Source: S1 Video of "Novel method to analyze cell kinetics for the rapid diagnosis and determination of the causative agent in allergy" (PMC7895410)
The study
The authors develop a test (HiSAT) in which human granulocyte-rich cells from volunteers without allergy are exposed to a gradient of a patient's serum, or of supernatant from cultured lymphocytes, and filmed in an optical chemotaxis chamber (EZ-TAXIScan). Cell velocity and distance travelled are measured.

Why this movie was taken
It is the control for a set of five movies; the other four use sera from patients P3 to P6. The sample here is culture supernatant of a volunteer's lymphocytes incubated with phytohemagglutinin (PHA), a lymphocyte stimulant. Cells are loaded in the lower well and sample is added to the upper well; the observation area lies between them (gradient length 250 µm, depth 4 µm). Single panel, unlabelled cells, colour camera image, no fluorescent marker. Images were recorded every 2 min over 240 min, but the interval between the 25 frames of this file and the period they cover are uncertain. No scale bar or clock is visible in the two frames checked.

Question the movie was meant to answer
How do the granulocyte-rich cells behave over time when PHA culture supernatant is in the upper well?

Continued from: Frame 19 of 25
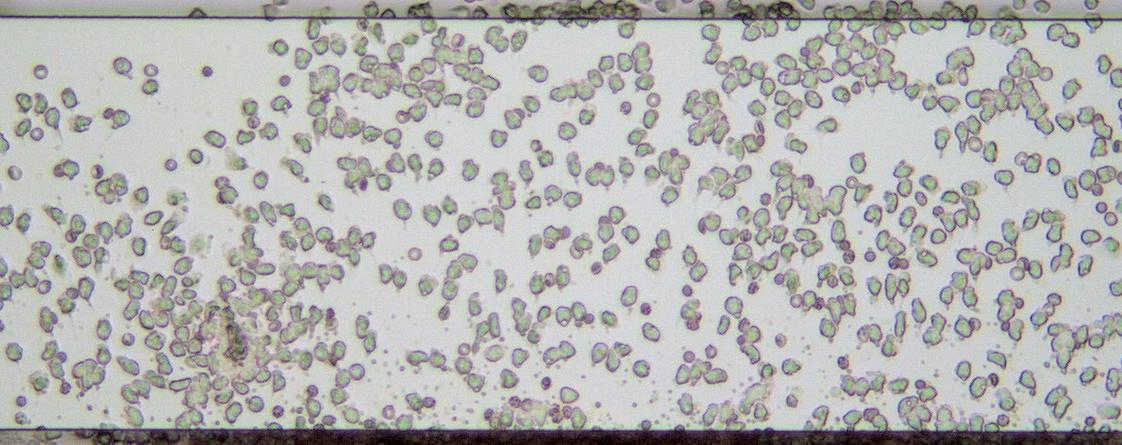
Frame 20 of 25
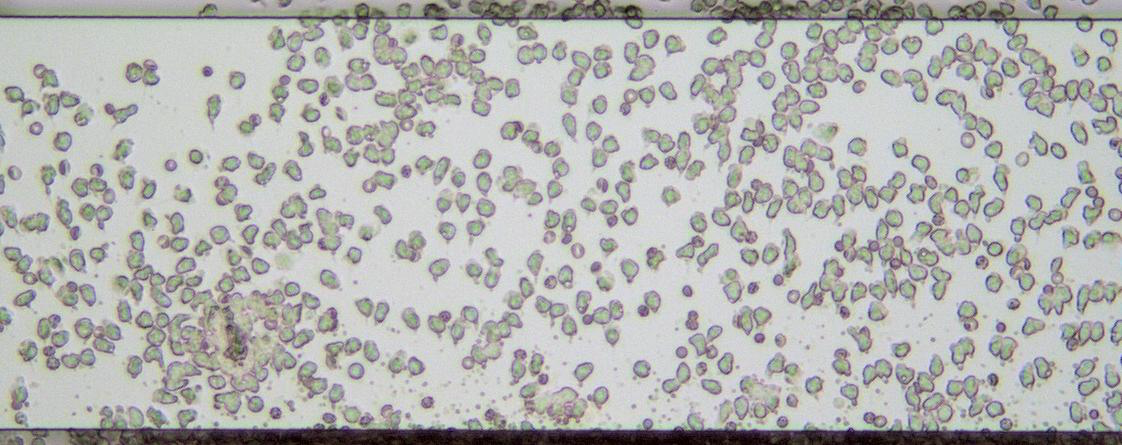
The granulocytes keep crawling toward the source. Several central cells probably advance about 15–20 µm, including one carrying a bright vacuole-like spot. Their broad fronts and thin tails keep a common orientation, so the cue still seems effective. The lower-well side behind them is sparse in patches, but the number of cells there is only slightly below its peak and the well edge is still packed, so exhaustion of the supply is not shown.

Contacts with erythrocytes keep turning over. A pale ring previously half-covered is exposed almost in place, and another red cell stays put as its granulocyte neighbours change. A crescent-shaped one nearby probably regains a round outline after its neighbour leaves, consistent with elastic deformation or simple uncovering. One pale ring probably shifts about 6 µm away from the source, opposite to granulocyte traffic, which suggests local jostling rather than consistent dragging.

Beyond the clump, some flank cells also move up, while the collar persists. The earlier ghost there is no longer visible, but another pale, outline-free remnant lies between clump and centre, and a blurred cell sits still near the source, so a few cells are probably lysing.

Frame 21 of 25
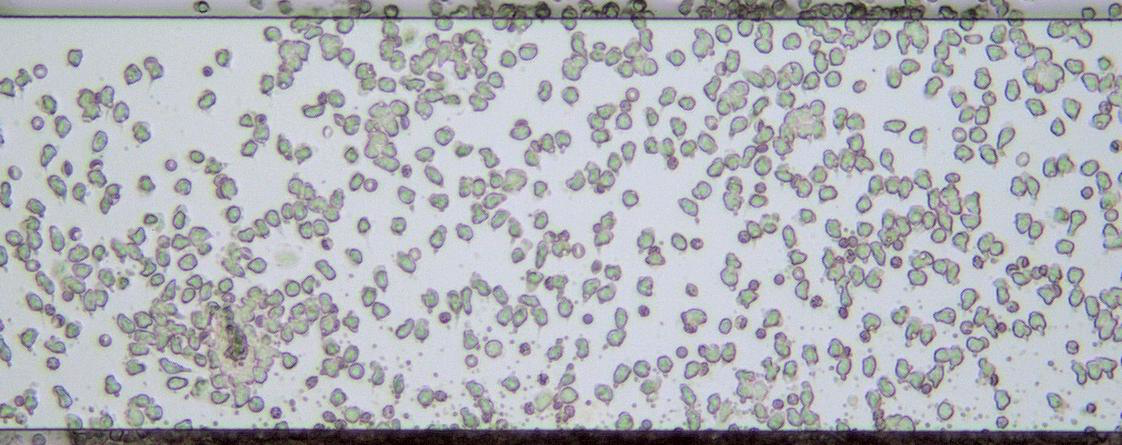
The granulocytes keep crawling toward the source, but some now converge into a tight cluster. In the right-central area, several that lay just behind a pale, blurred cell probably advance about 15–20 µm and pack where it was, their outlines merging. If that cell was dying, its contents or LTB4 from its neighbours could have drawn them in; in wounded fish, contact with necrotic cells triggers chemoattractant synthesis in clustering neutrophils (PMC7372224). Yet the pale remnant between clump and centre stays put with nothing packed around it, so a dying cell does not regularly recruit here. Chance pile-up against an obstacle remains possible. Similar pale bunches sit nearer the source, so calling the clusters mostly passing traffic may be too simple.

A nearby long granulocyte with a ragged rear is probably now a compact oval about 8 µm ahead, which would fit delayed tail release and myosin-driven retraction.

Erythrocytes mostly stay put, even as one loses its granulocyte neighbour and gains another; a few shift several micrometres beside crawling cells. The clump keeps its collar, and recruitment from the lower well remains uneven.

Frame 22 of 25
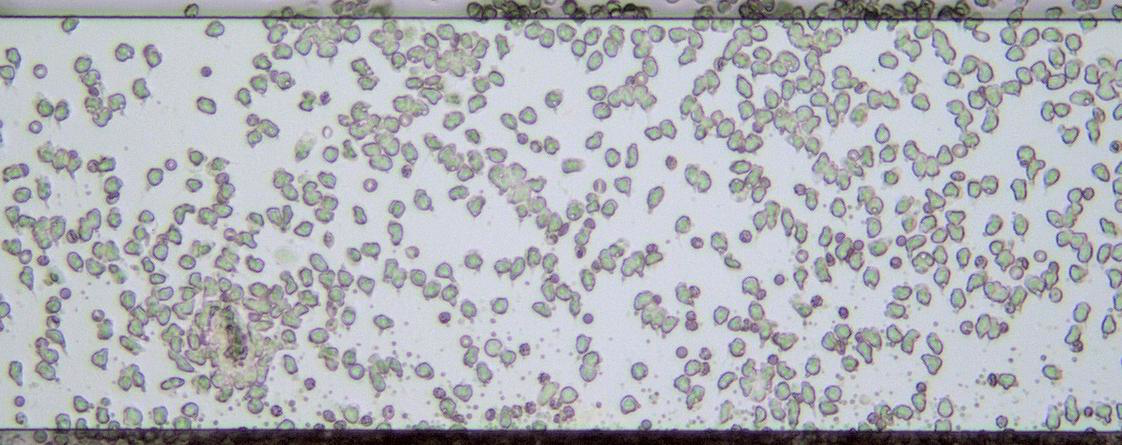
The granulocytes are still crawling toward the source, and mid-gap some now crowd around a pale, flattened patch. That patch stays close to where a pale cell lay, while neighbours from the lower-well side pack against it and trail back in a chain. Attraction by a damaged cell could explain this, but so could a pile-up behind an adherent one. The second looks at least as likely, because outline-free remnants near the clump and near the source draw no crowd of their own. The right-central cluster probably shows more separate outlines again, so convergence there need not mean a lasting swarm.

Not every granulocyte responds: a large, smooth, round one near the lower well stays in place, unpolarised, while a row nearby probably advances 25–30 µm. It may be unstimulated or no longer viable. Another, fixed near the source for several frames, is now losing its outline.

Most erythrocytes hold position. One seen only as a dark crescent beneath granulocytes is uncovered as a slit-centred ring, and another becomes half-covered almost in place. A pale ring probably shifts 12 µm toward the source with a granulocyte against its rear, which suggests pushing. Central recruitment is thinner.

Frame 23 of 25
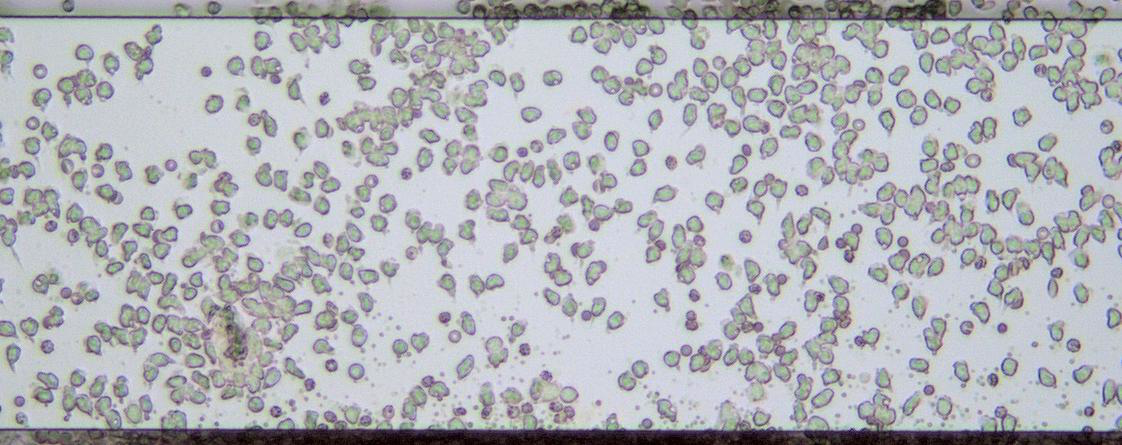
The granulocytes keep crawling toward the source, and the mid-gap crowd seen last time is partly coming apart. The chain behind has broken up, and several of its cells probably moved up about 20–25 µm into a loose row just ahead. A tight core of about three cells with merged outlines, however, still sits within several micrometres of the pale patch. Passing cells leave, while a few stay. A spread, adherent cell or mutual adhesion at that spot would explain this better than pure traffic; a dying cell hidden beneath them is not excluded.

Near the source, the cell that was losing its outline has faded in place to a pale ghost with a clear zone around it, probably by lysis. No granulocytes pack onto it, so dying cells are not general seeds for swarms here.

A knot of granulocytes nearer the lower well has left its place, with only one or two cells there now. Around these sites most erythrocytes hold position: the slit-centred ring is now half-covered, and another red cell loses its granulocyte neighbour almost in place.

Some round granulocytes near the lower well barely move, suggesting weak activation or poor viability. Central recruitment stays thin, and the clump's collar persists.

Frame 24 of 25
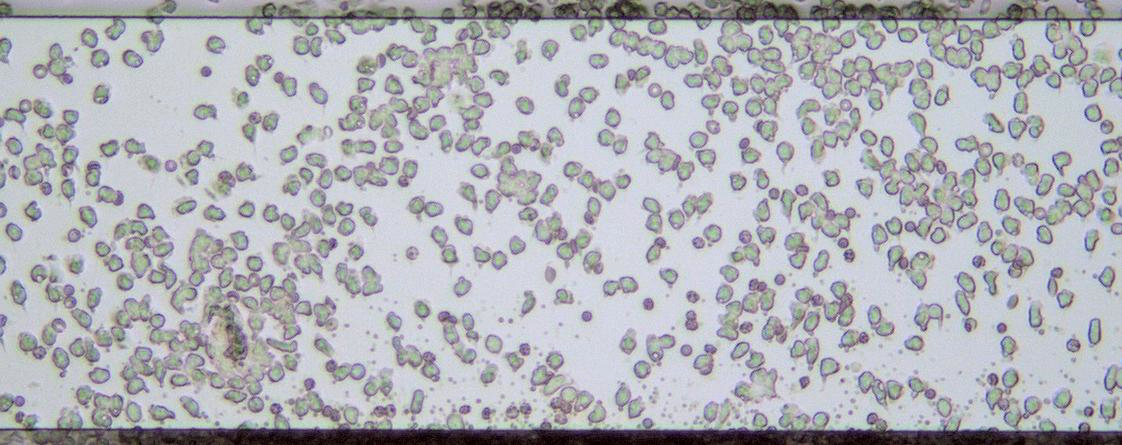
The granulocytes keep crawling toward the source and jostle into new groupings. In the right flank, about a dozen now form an open cluster, probably after advancing 15–25 µm. They still have separate outlines and several trail tails, so a shared cue with crowding explains this better than firm aggregation.

Mid-gap, the small core has grown into a rosette of about five granulocytes with merged outlines, still within about 10 µm of where the pale patch lay two frames ago. Freely crawling cells would have gone two or three times as far. This crowd is therefore anchored, while cells join and leave it; adhesion to a spread or damaged cell, or local relay signals, could hold it.

Erythrocytes respond unevenly: a red cell and its spindle-shaped partner, and two other dark red cells, stay almost fixed, while pale rings among the granulocytes probably shift 10–12 µm toward the source. Pushing or dragging by crawling neighbours fits this better than flow. Pale rings may also grip the surface less.

Recruitment from the lower well stays patchy and the clump keeps its collar.

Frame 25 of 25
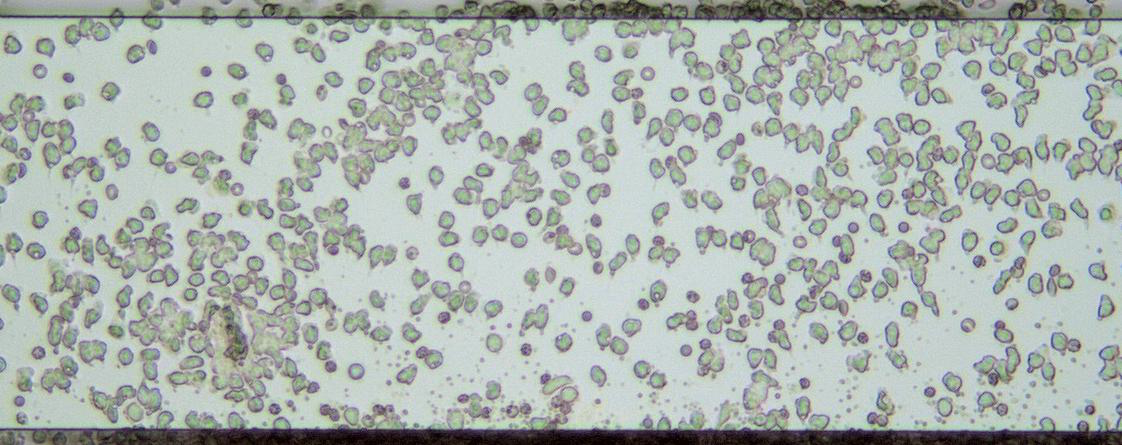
The granulocytes are still crawling toward the source as the movie ends, but the population has reached a balance: the number in the gap has levelled since about frame 20 as arrivals match departures. Central cells probably gain 10–20 µm, some slightly below the earlier pace, with thin tails still pointing back. Near the source many pack together and lose that orientation, and more cells than before stay in place. Crowding, adhesion or a flatter gradient there could each cause this. The anchored mid-gap rosette opens partly but keeps its place.

Several erythrocytes stay fixed as their granulocyte neighbours leave. Two pale rings also hold position while a dark red cell touching a granulocyte probably shifts about 5 µm, so my suggestion that pale rings grip less now looks weak; contact matters more. A smooth, round granulocyte stays put, so unresponsiveness persists in a few cells.

Central recruitment is thin and the clump keeps its collar. Overall, the supernatant accompanies sustained, polarised migration across the gap, with waves of entry, variable speeds and changing contacts. This fits chemotaxis, perhaps to lymphocyte chemokines, but the movie cannot identify the attractant or exclude direct PHA effects.

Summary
Granulocytes, probably mostly neutrophils, crawl from the lower well across the 4 µm-deep gap toward the PHA supernatant. In known neutrophil biology, chemoattractant receptors steer actin assembly at the front while myosin retracts the rear (PMC9630475); the broad fronts and trailing tails fit this. Times are given as frames; if the 25 frames span 240 min, they are 10 min apart.

Few cells have entered at frame 1. The first cohort is a third of the way across by frame 4 and three-quarters by frame 7, and crosses at frame 10. A denser second wave is halfway by frame 9 and reaches the source edge around frame 14; after that, entry is a continuous stream. Granulocytes in the gap rise from about 110 (frame 4) to 300 (frame 10) and level off near 550 from frame 20. Many groups gain 15–30 µm per frame (net 1.5–3 µm/min on that assumption). The sparse flank fills from about frame 13. Central recruitment is patchy from frame 16 and lower from about frame 22. In the last frames cells pack near the source and more of them stay in place. Untouched erythrocytes barely move, which excludes bulk flow. Most clusters form and loosen, but one mid-gap rosette stays anchored.

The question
The granulocytes respond with sustained, polarised migration toward the upper well, in at least two waves, and cross the gap in large numbers. Individual pace varies, and a few cells stay round and immobile or appear to lyse. The movie answers how they behave clearly: frames 4–10 show entry and first crossing, 11–16 the second wave, and 20–25 continued movement with accumulation at the source.

It answers only partly why. In a companion film with supernatant from lymphocytes given no allergen, some granulocytes polarise but far fewer enter, and only a few cross by frame 25. That suggests the strong response depends on the stimulated supernatant, although the lymphocyte donor and the cell sample differ. With serum from patient P3, cells already reach the source by frame 5, so this response is not the fastest possible. Without medium-only, uniform-supernatant and PHA-alone controls, chemokinesis with one-sided loading, or direct PHA effects, remain possible. Absolute velocity is uncertain because the frame interval is.

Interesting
1. Granulocytes build a lasting collar around the stationary clump; the count near it roughly doubles from frame 7 to 13 and then holds, although some leave. This could mean local attraction, adhesion or obstruction. The collar is certain, its cause is not. Test: compare tracks near clumps and inert obstacles, with and without an LTB4-receptor blocker.

2. A few cells stop, lose their outline and fade to ghosts in place (near the clump, frames 17–22; near the source, frames 18–25), probably by lysis. No crowd packs onto them, so dying cells are not general swarm seeds here, though swarms elsewhere depend on necrotic contact (PMC7372224). The fading is clear; lysis is likely, not proven. Test: propidium iodide during imaging.

3. Granulocytes enter in waves, and the flank beyond the clump fills late (about 17 cells at frame 9, 41 at 16, 58 at 20). The lower-well edge beside it thickens over the same frames, favouring late cell supply over relay signalling or a slow gradient. Test: load cells evenly, image a tracer of chemokine size and block LTB4 synthesis.

4. Particles about 2.5 µm across roughly double in the third of the gap nearest the lower well. The film without stimulation has even more despite few migrating cells, and the P3 film fewest despite many, so shed tails are an unlikely main source; neutrophil trails are also below 1 µm (PMC7806483). Platelets or debris loaded with the cells fit better. Test: stain for CD41 (platelets) and CD66b (granulocyte membrane).

